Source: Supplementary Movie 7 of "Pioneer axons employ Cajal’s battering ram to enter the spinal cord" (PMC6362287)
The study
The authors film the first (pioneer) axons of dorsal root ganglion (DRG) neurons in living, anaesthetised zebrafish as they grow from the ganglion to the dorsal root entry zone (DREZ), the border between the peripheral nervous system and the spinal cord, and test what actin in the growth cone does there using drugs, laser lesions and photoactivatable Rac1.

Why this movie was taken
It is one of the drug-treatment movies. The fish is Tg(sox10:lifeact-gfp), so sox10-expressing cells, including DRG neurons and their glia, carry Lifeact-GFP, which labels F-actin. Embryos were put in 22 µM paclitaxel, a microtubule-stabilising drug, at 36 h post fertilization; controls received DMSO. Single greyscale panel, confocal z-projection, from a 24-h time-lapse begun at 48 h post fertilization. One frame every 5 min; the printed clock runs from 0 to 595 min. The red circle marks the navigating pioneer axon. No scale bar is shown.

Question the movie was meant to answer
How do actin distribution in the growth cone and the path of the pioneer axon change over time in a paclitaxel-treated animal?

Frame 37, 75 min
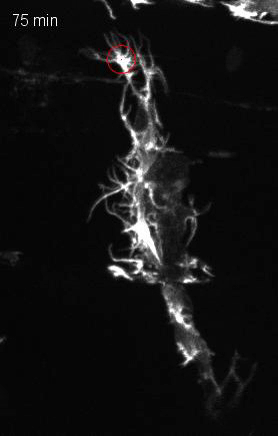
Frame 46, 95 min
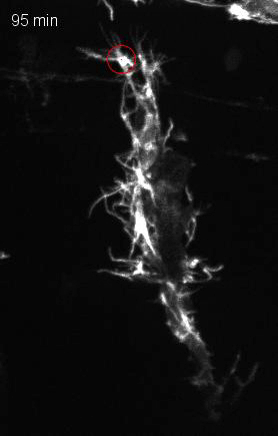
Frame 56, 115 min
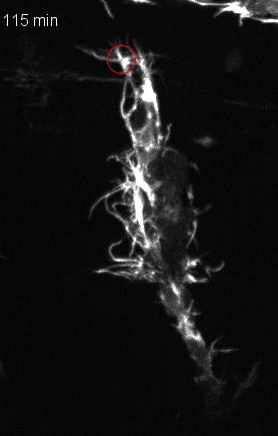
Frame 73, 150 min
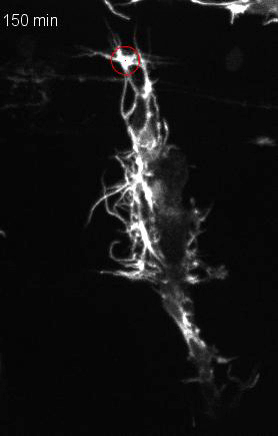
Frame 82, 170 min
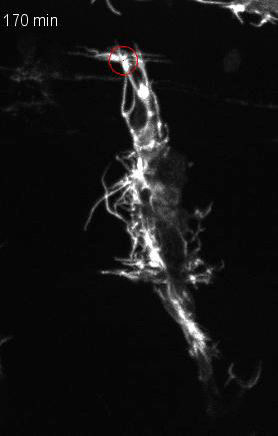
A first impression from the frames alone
The growth cone's filopodia align along the cord's long axis more than two hours before either arm forms. Seen: the filopodia form a dorsal or radial fan up to about 75-115 min. By 135-150 min, long fine filopodia lie in opposite directions along the cord's axis, and they persist through about 235 min while the core stays in place. The first arm lengthens only after about 300 min and the second after about 360 min. Inference: the filopodia may already be sampling an ordered longitudinal substrate, perhaps inside the cord. Entry could then have happened around 120-150 min, with the long-lived core afterwards acting as an anchor or branch organiser rather than as the invasion step itself. The notes place likely entry later. The other reading is that a grooved surface outside the cord aligns the filopodia before entry.

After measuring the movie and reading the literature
Sensory growth cone points both ways before branching
In two untreated zebrafish, a sensory axon stalled at the edge of the spinal cord swung its fine protrusions from pointing upward to pointing both head-ward and tail-ward before its two branches were established, and a drug-treated fish showed a slower, one-side-first version.

A pioneer sensory axon stops at the spinal cord's edge, crosses it, and sends one branch toward the head and one toward the tail. The first reader proposed that in a paclitaxel-treated fish the filopodia line up along the cord over two hours before either arm, and that entry might already have happened.

What could not be tested comes first. Movie 7 is a flat projection without a cord label, so the time of entry is unknown; and it is one treated fish.

In Movie 7 the reorientation is real but untidy. The index of faint protrusions rises from -0.49 to 0.00 at 90-115 min and +0.40 at 150-175 min; an unmasked version hardly showed it. The leftward process is out at 35 min, so it is not later than the alignment. Rightward filopodia appear at about 125-150 min, nearly vanish at 220-260 min, and may belong partly to a neighbouring process.

The clearer evidence is in untreated fish. In 2 of 2 lateral Lifeact movies (2 and 3) a dorsal fan gives way to filopodia pointing both ways: -0.28 to +0.82, and -0.03 to +0.79. The core lasts about another 110-125 min at 5 min per frame, but a swelling on Movie 2's left process is visible within about 5 frames, so the lead over that arm is short. Of five other movies opened, two show the stage clearly, one loosely by eye, one (SU6656) not, and one is too dim.

In 3 of 3 aligning fish the core comes first, so it is not merely a later anchor. Nor is it shown to be required: SU6656 Movie 6 and lesioned Movie 5 develop processes along the cord without a visible core.

In the one fish with depth, Movie 4, filopodia lie within 1-2 px of the glial line before and during arm growth. That places them at the boundary and leaves both entry and an outer groove open.

The source text says most filopodia retract at this stage, yet Fig. 3a shows them extended along the cord on both sides; Movie 2 supplements that panel. No retrieved passage measures their direction. Supplementary Fig. 4 was read by legend only. Mouse work proposes a turn followed by a second branch; two-sided filopodia do not refute that.

Judgement: a real, modest stage, already pictured in the source and of a known kind. Early entry and mechanism remain inference. Filopodial angle and depth in the original stacks, across control and drug groups, would decide.

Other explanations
(a) Entry has already happened and filopodia run inside the cord: about 35%. For: the paper calls the core stage 'entry'. Neither way: in the one fish with depth (Movie 4), rightward filopodia peak within about 1-2 px of the red glial line before and during arm growth, and the display cannot resolve the side.
(b) A grooved outer surface aligns them before entry: about 40%. For: same depth data. Against: in Movie 2 the growth cone sat with a dorsal fan in nearly the same place for many frames before the flip.
(c) Paclitaxel causes it: about 5%; untreated Movies 2 and 3 show it more strongly. Slowing by paclitaxel is possible but rests on one treated fish.
(d) The neighbouring process contributes the right-hand filopodia of Movie 7: about 50%; it cannot explain Movies 2 and 3.
(e) Drift, splicing or display artefact: under 3%.

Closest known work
Nearest: PMC6362287 (source; opened): the same stage pictured in Fig. 3a, without angle analysis in what I read. What is left as new is only the measured orientation change and its order (core first, then alignment, then arms).
PMC11333043 (opened, passages): mouse DRG bifurcation model, turn first and second branch later; asks for live imaging. Differs: two-sided filopodia in zebrafish Movies 2 and 3; filopodia are not branches, so this does not refute the model.
PMC5397050 (opened, passages): zebrafish time-lapse; growth cone stops, then enters; no orientation in passages read.
PMC6996490 (opened, passages): taxol-treated regenerating axons form anterior and posterior projections; no pre-alignment in passages read.
PMC3012734 (abstract only): filopodia sense line patterns in culture. PMC8714070 (abstract only): branches from filopodia persist more than growth cone splits.
Kikel-Coury et al. 2021, cited in PMC11333043, was not opened and is the main unread neighbour.

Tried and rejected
Sector counts were contaminated by the neighbouring process in Movie 7 and by the dorsal left arm in Movie 2. The unmasked orientation index barely showed the change in Movie 7; masking bright structures revealed it, and the same masked measure finds the visible flips in Movies 2 and 3. The masked index was not run on Movies 4, 5 or 6. The red-line position at the core column of Movie 4 was unreliable. Rejected: core acting only after alignment; both-sided filopodia persisting to 235 min; my own earlier suggestion that the core may be needed for alignment (Movies 5 and 6 speak against it).

